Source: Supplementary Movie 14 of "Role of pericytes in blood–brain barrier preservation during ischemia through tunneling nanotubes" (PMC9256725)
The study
The authors co-culture human brain pericytes, endothelial cells and astrocytes, film them live, and ask how these cells interact normally and after the astrocytes have been stressed.

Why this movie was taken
It belongs to the staurosporine experiments. Human astrocytes were treated with staurosporine (1 µM, 3 h), a drug that induces apoptosis, then washed and co-cultured for about 24 h with untreated pericytes. By the text order, no cytoskeletal drug was added here. Red is MitoTracker Deep Red, loaded into the pericytes' mitochondria before mixing. Blue is CellMask Orange (false colour), which labels astrocyte plasma membrane and, after some hours, internalised vesicles. The grey background appears to be transmitted light; the last frame shows only this grey image. Single panel, live fluorescence microscopy. The printed clock runs from 0 to 21 min 11 s over 161 frames, on average about 8 s apart. Scale bar 25 µm.

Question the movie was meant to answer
What do the pericyte mitochondria do over time in culture with staurosporine-treated astrocytes, and do they pass between cells, and if so by what route?

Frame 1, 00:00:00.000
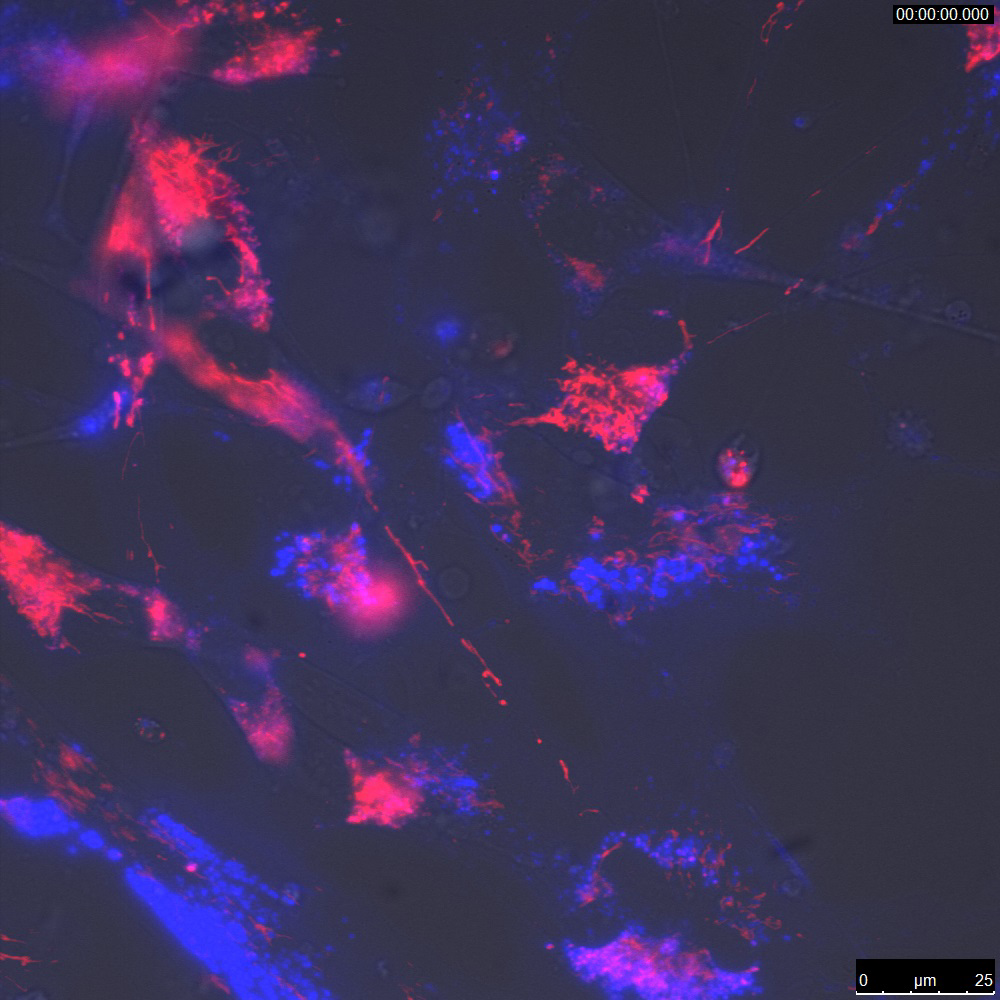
This co-culture pairs pericytes, whose mitochondria were preloaded with MitoTracker, with astrocytes pre-stressed by staurosporine, a broad kinase inhibitor that triggers mitochondrial apoptosis. At the blood-brain barrier the two cell types are close neighbours. In other systems, motors carry mitochondria along microtubules, and stressed cells can receive mitochondria through thin intercellular bridges (tunnelling nanotubes), in released vesicles or by engulfing debris. The movie asks whether any such route operates here.

After about 24 h together, many cells are still spread and attached, so a good part of the culture has survived. Presumed pericytes hold dense, branched mitochondrial networks around the nucleus. One sends out a long, thin process in which elongated mitochondria lie in single file, with gaps between them, as expected of organelles confined to a narrow track. Astrocytes have internalised much of their CellMask into clustered vesicles. Several vesicle-rich cells also contain thread-like, MitoTracker-positive mitochondria, sparser than in the pericytes. Transfer before filming probably explains this, but overlapping cells, dye leakage or pericyte uptake of CellMask-bearing material could look similar. Small rounded bodies carrying MitoTracker may be vesicles or apoptotic fragments, another possible vehicle. One frame cannot show movement, or whether the process actually joins another cell.

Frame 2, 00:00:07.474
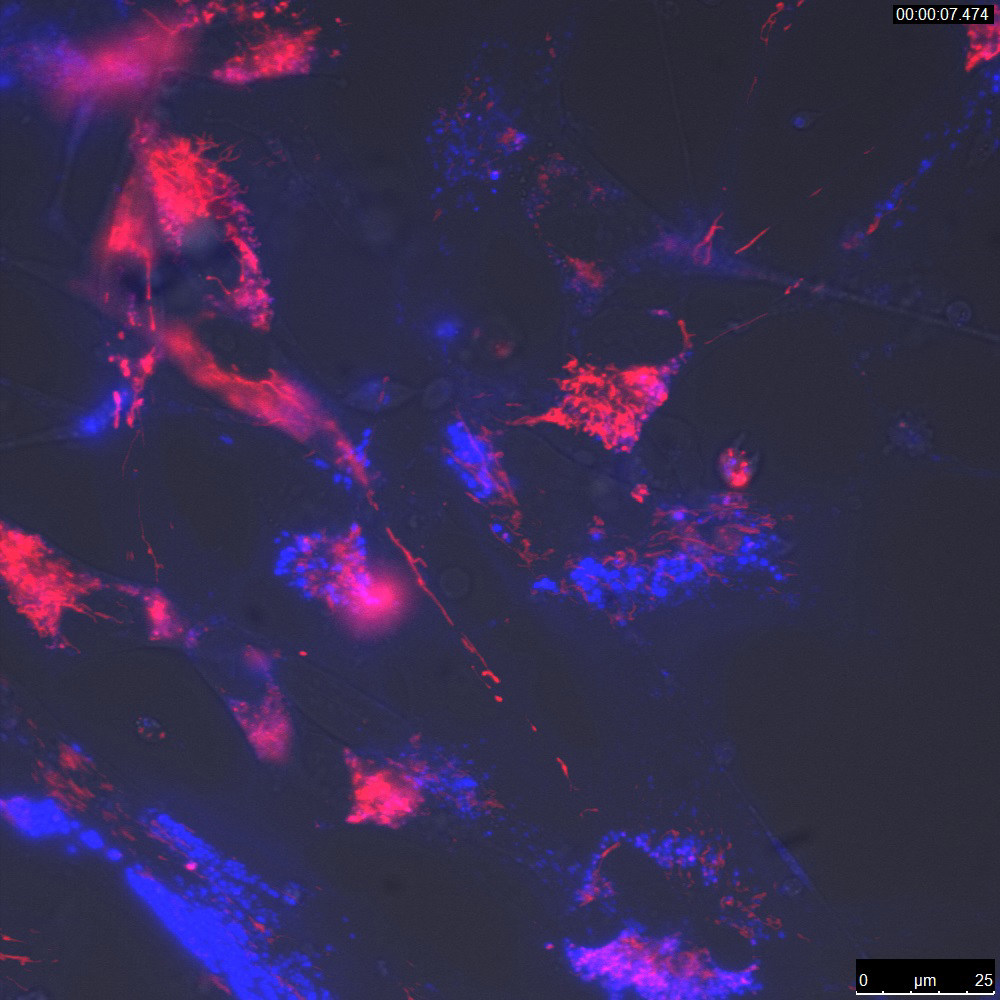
Mitochondria in the pericyte's thin process are already moving independently of one another. In about 7.5 s, the small isolated mitochondrion in the gap beyond the main file shifts roughly 2–3 µm back toward the pericyte body. The short one at the end of the file shifts about 1 µm the same way, while the longer, branched mitochondria nearer the body hardly move. If the isolated dot is the same organelle in both frames, it travels at about 0.3–0.4 µm/s, a speed typical of motor transport on microtubules and too directed for simple drift of the whole process. In most cells dynein carries cargo toward the cell centre, so it is the likely motor here, though two time points cannot exclude a brief back-and-forth excursion.

This inward step is not delivery to an astrocyte. The dense perinuclear networks and the astrocytes' CellMask vesicles stay essentially in place, and no mitochondrion is seen crossing between cells.

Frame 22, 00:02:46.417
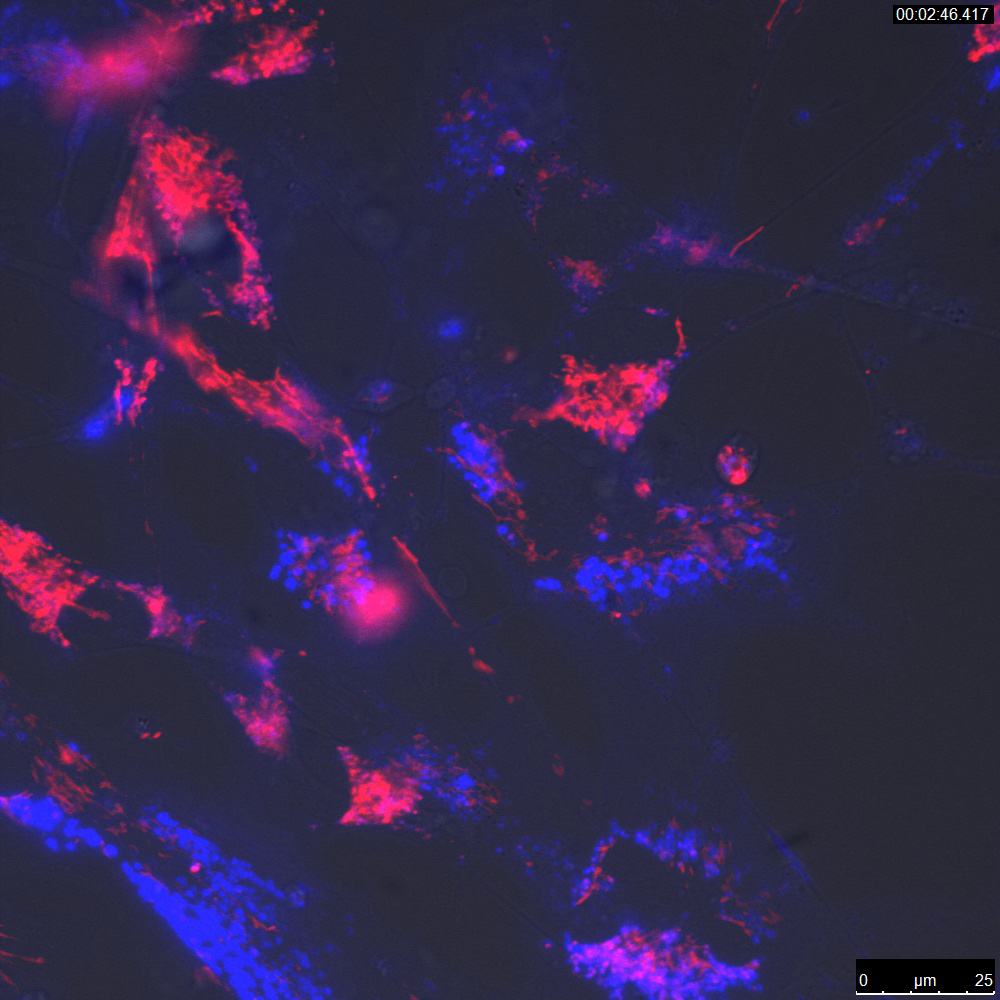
The mitochondria in the pericyte's thin process reorganise without streaming in one direction. The nearly continuous file now appears as a long rod, a shorter piece and scattered dots. After little early net movement, the rod creeps about 2 µm away from the pericyte body, widening the gap behind it, while the mitochondria at the base of the process barely shift. So the inward step seen earlier was not a general retreat. Mitochondria on one track probably switch between dynein- and kinesin-driven movement, or between moving and tethered. Fission could also shorten the file, but no clean split is resolved.

Mitochondrial threads in two other fine pericyte processes have faded from view. The thicker pericytes sharpen over the same interval, so a focus shift may explain much of this fading; it is not evidence of delivery. The perinuclear networks and astrocyte vesicles largely hold position, and no mitochondrion is seen entering an astrocyte.

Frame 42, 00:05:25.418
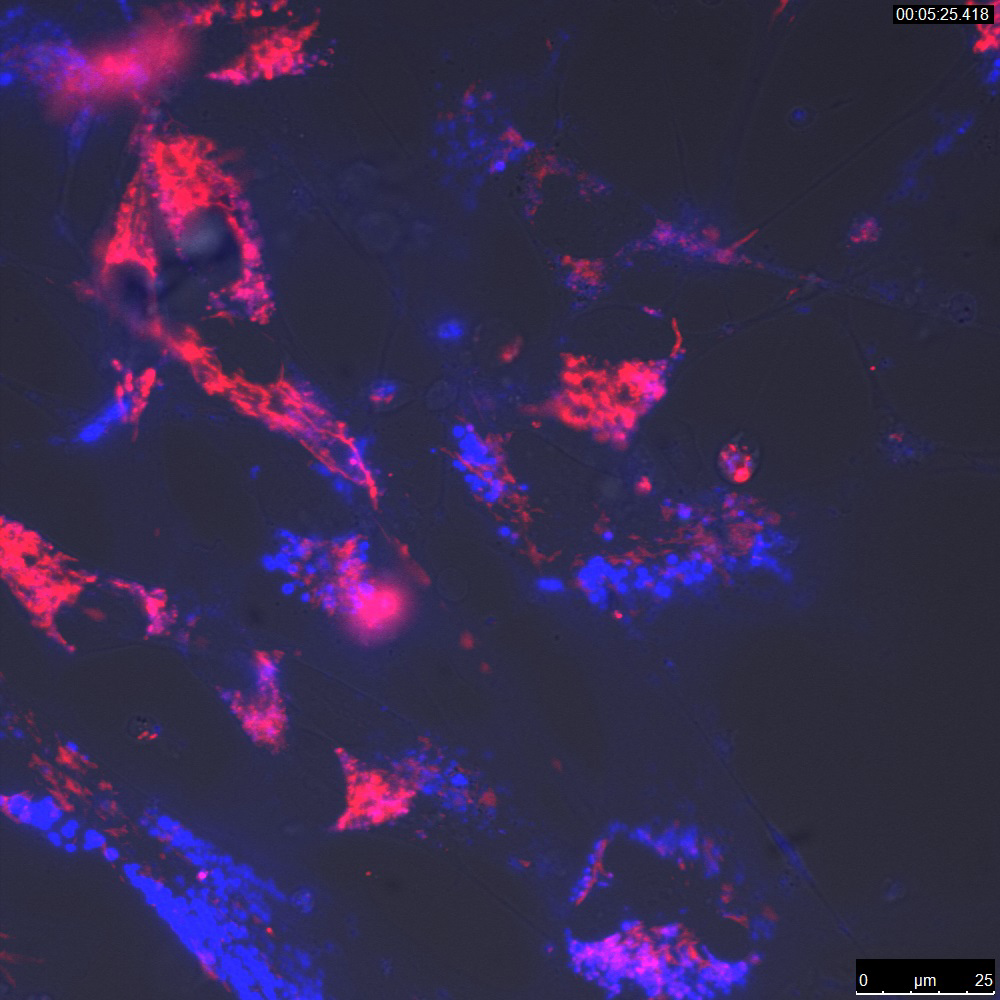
Mitochondria in the pericyte's thin process mostly hold their places, which fits tethering between occasional runs. Followed from frame to frame, the two small mitochondria just beyond the rod shift by no more than about 2 µm. A fainter one farther out slides about 3 µm toward the cell body before fading, and the most distant one moves about 1 µm, so the process has not retracted. The rod's inner end stays put, although the rod finally looks half as long, about 10 instead of 20 µm. Its outer half broadens and fades over the last half minute while the astrocytes' vesicles begin to blur, so loss of focus explains the shortening better than contraction, fission or transport. Meanwhile a fine mitochondrial thread appears in the gap behind the rod. A faint bead on it seems to run about 4–5 µm outward in under a minute, near 0.1 µm/s, as expected of a kinesin-driven run if it is a single organelle.

Inside an astrocyte, a compact MitoTracker-positive spot creeps about 1.5 µm among CellMask vesicles. It was already there, so this is movement within the recipient, perhaps in an endosome, not a transfer event. No mitochondrion is seen crossing between cells.

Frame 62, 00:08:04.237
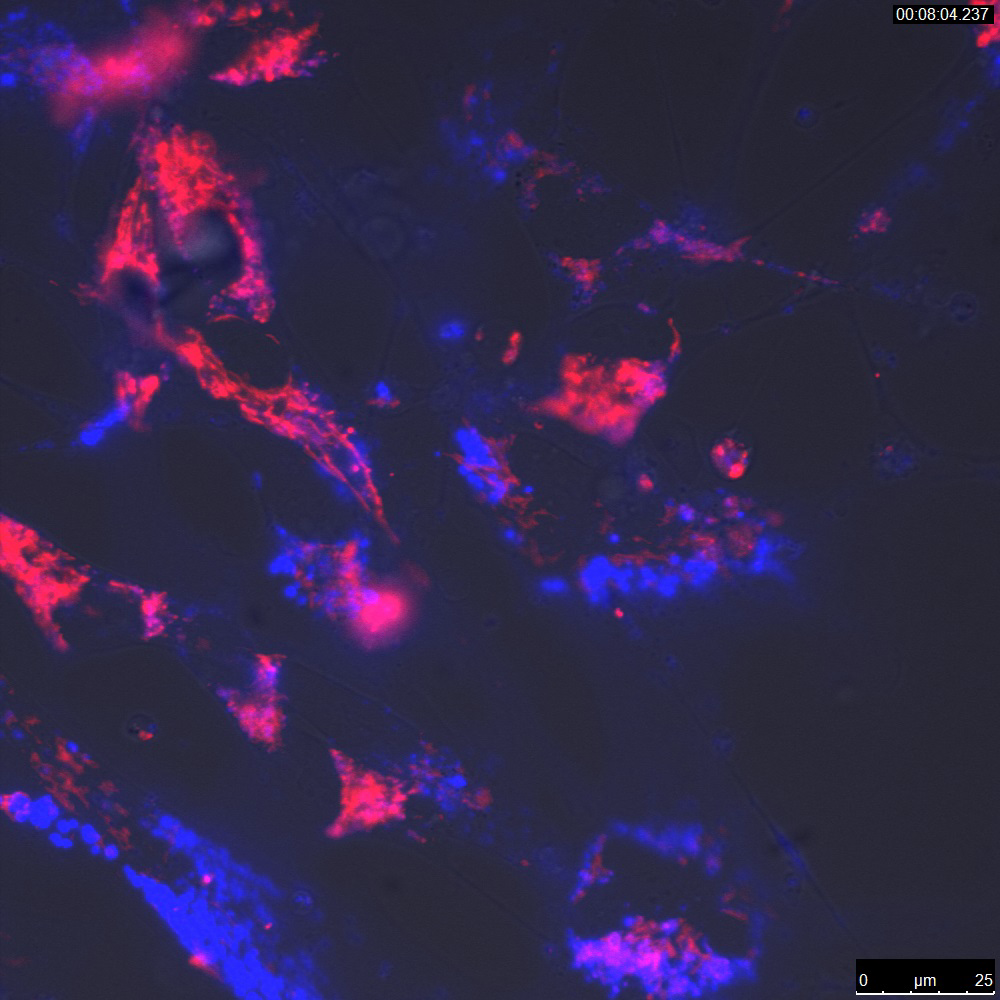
Inward movement in the long pericyte's thin process is short and slow. The bright knot at the rod's inner end shifts about 3 µm toward the cell body in roughly a minute and a half, about 0.03 µm/s, and meets a fine thread that now spans the gap from the main mitochondrial file. Fusion and simple overlap cannot be told apart here. The rod's outer part does not follow: a broad, dim remnant stays in its old position and fades, and the small mitochondria farther out also fade close to their places. The rod has therefore not been reeled in as a whole. The outer process is more likely leaving the focal plane, because nearby astrocyte vesicles blur as well.

Another fine process, running from a cell with mixed MitoTracker and CellMask signal, now shows a row of small mitochondria. Most appear as the process itself becomes sharper, then stay still. The leading one, however, advances about 3 µm away from the cell body, roughly 1 µm/min. In nanotubes between heart cells, mitochondria moved in bursts at a comparable mean of 17.5 nm/s (PMC5833423), so slow transport is plausible, but its destination is unresolved. Neither process visibly delivers mitochondria to an astrocyte.

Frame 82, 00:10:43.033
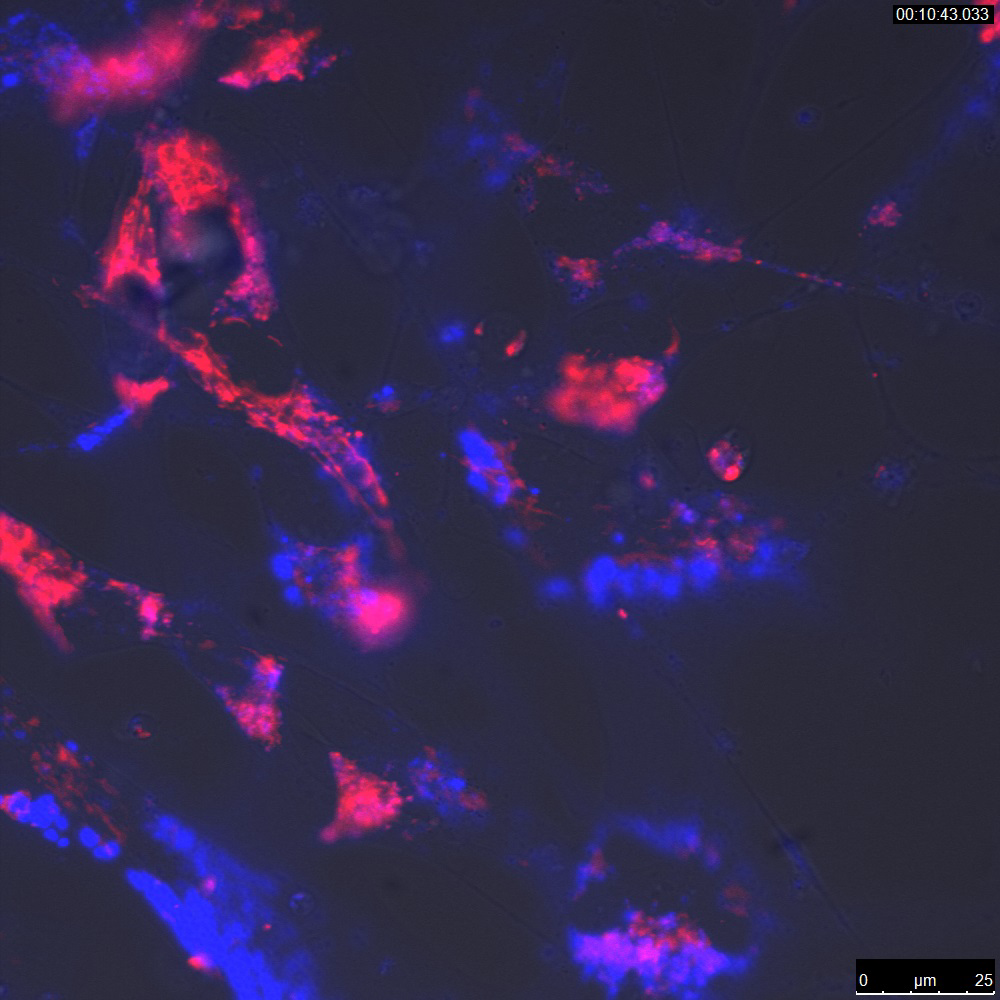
The long pericyte's mitochondria now begin to arrange themselves around a rounded, CellMask-bearing compartment. By about 10:10 the mitochondrial threads near the cell's outer end part on either side of a space some 4–5 µm across, as expected if a large endosome or vacuole pushes them aside, although an overlapping astrocyte process could look similar. Beyond it, the file's tip keeps its position but becomes uneven and broad, and the dim remnant of the former rod is still faintly visible farther out. Neighbouring networks and astrocyte vesicles blur too, so the tip is probably leaving focus, and neither fission nor detachment is shown.

In the other fine process, from the cell with mixed labels, small mitochondria persist as separate dots in single file. The leading one gains only about 1 µm, so its earlier outward run has slowed or stopped, and its destination remains unresolved. A compact cell touching CellMask-rich material loses the lower arm of its MitoTracker-positive mass. The whole mass blurs at the same time, so defocus explains this better than retraction. The CellMask-rich material gains no obvious new mitochondrion, so none of these changes demonstrates transfer.

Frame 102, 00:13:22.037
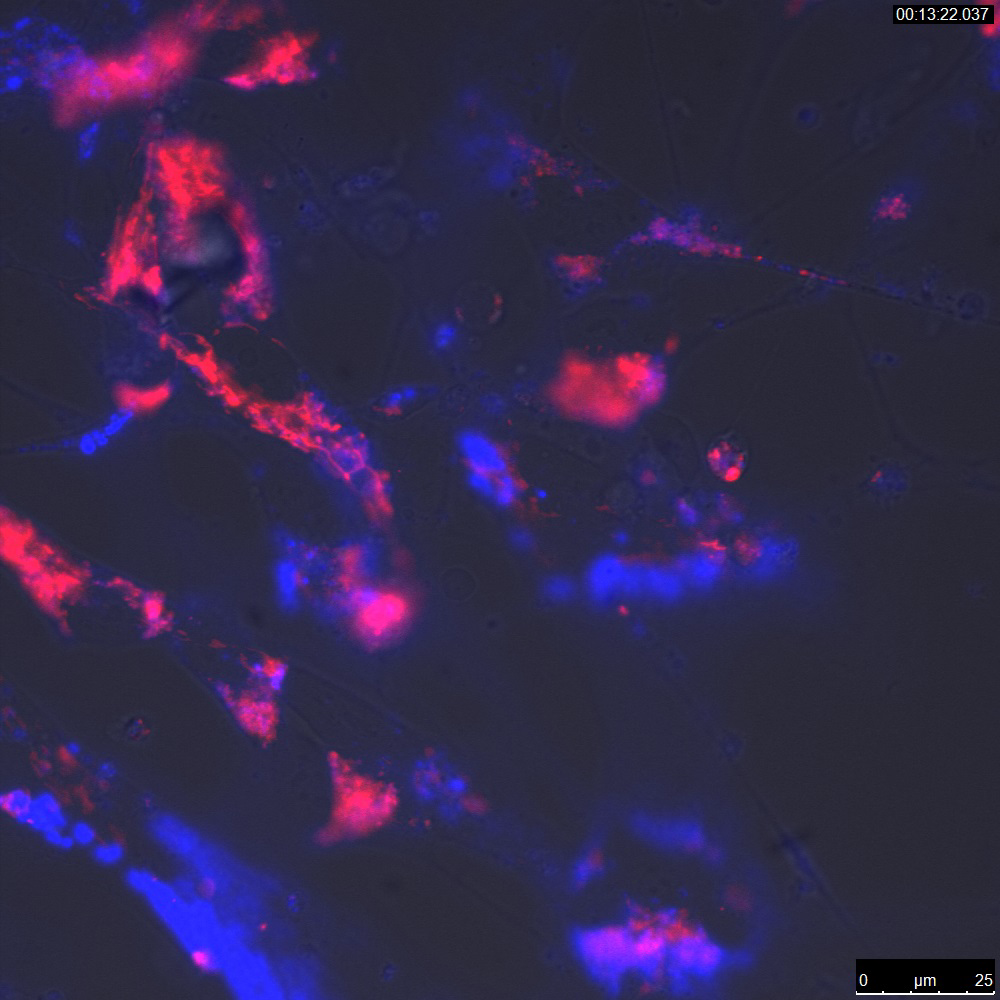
Mitochondria in the outer part of the long pericyte stay draped around the rounded, CellMask-bearing compartment, and the mesh becomes clearer as a second rounded profile shows beyond the first. These may be large endosomes or vacuoles pushing the mitochondria aside, perhaps holding astrocyte membrane the pericyte has engulfed. An overlapping astrocyte process would look similar. Astrocyte vesicles blur strongly meanwhile, so a focus change may exaggerate the rearrangement. The outermost segment stays faint, leaving its detachment unproven.

Between a bright pericyte and a cell with both labels, a sparse row of small mitochondria becomes clearer. The largest, already present at the start, creeps about 1.5 µm toward the dual-labelled cell, of which roughly half is shared by the cells around it. This arrangement would suit an intercellular bridge, but membrane continuity is not visible. In the other fine process, the beaded mitochondria barely advance.

A rounded body about 9 µm across, with MitoTracker-positive masses at opposite edges, moves about 7–8 µm across the culture. Its outline suggests an apoptotic body or large vesicle, a possible vehicle, but no cell is seen taking it up. Transfer remains undemonstrated.

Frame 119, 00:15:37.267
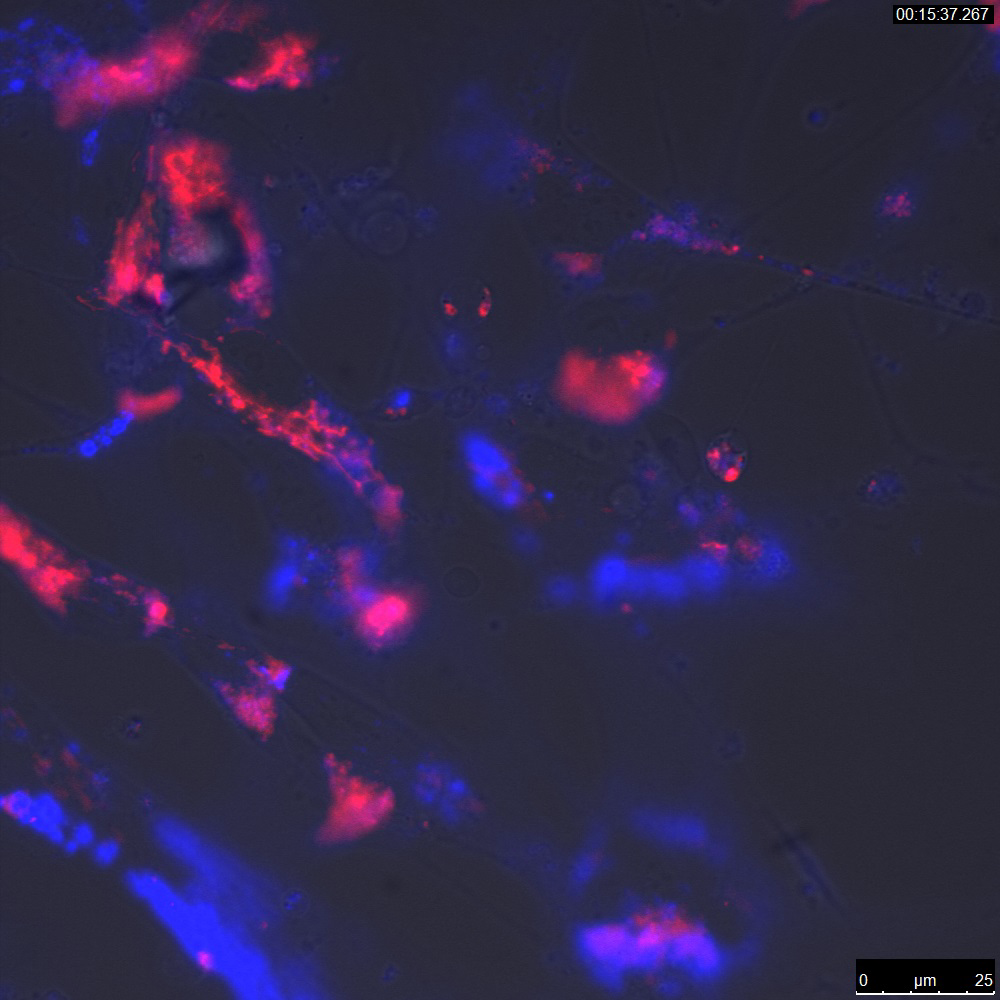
The long pericyte's mitochondria stay wrapped around the rounded, CellMask-bearing compartments for nearly two minutes, which fits organelles draped over real endosomes or vacuoles better than a passing overlap. Only in the last 24 s or so do the rings lose definition. The mitochondria may be repacking, although blurring of nearby cells points partly to focus. The faint segment beyond the tip fades gradually, with no mitochondrion seen moving off, so retraction, detachment and defocus all remain possible.

In the other fine process, part of the leading mitochondrial signal runs about 2–3 µm farther outward in little over a minute, then fades, while the rest of the row thins to a few stationary dots. This is again movement away from the dual-labelled cell body, and its destination is not seen. Between the bright pericyte and the other dual-labelled cell, the largest mitochondrion creeps only about 1 µm, much of it shared by the pericyte beside it.

The mobile rounded body keeps its outline while its two MitoTracker-positive masses dim, then brighten again about 5 µm apart. They were never free debris: turning of a membrane-bound apoptotic body or vesicle through the focal plane would explain the change. No mitochondrion visibly crosses between cells.

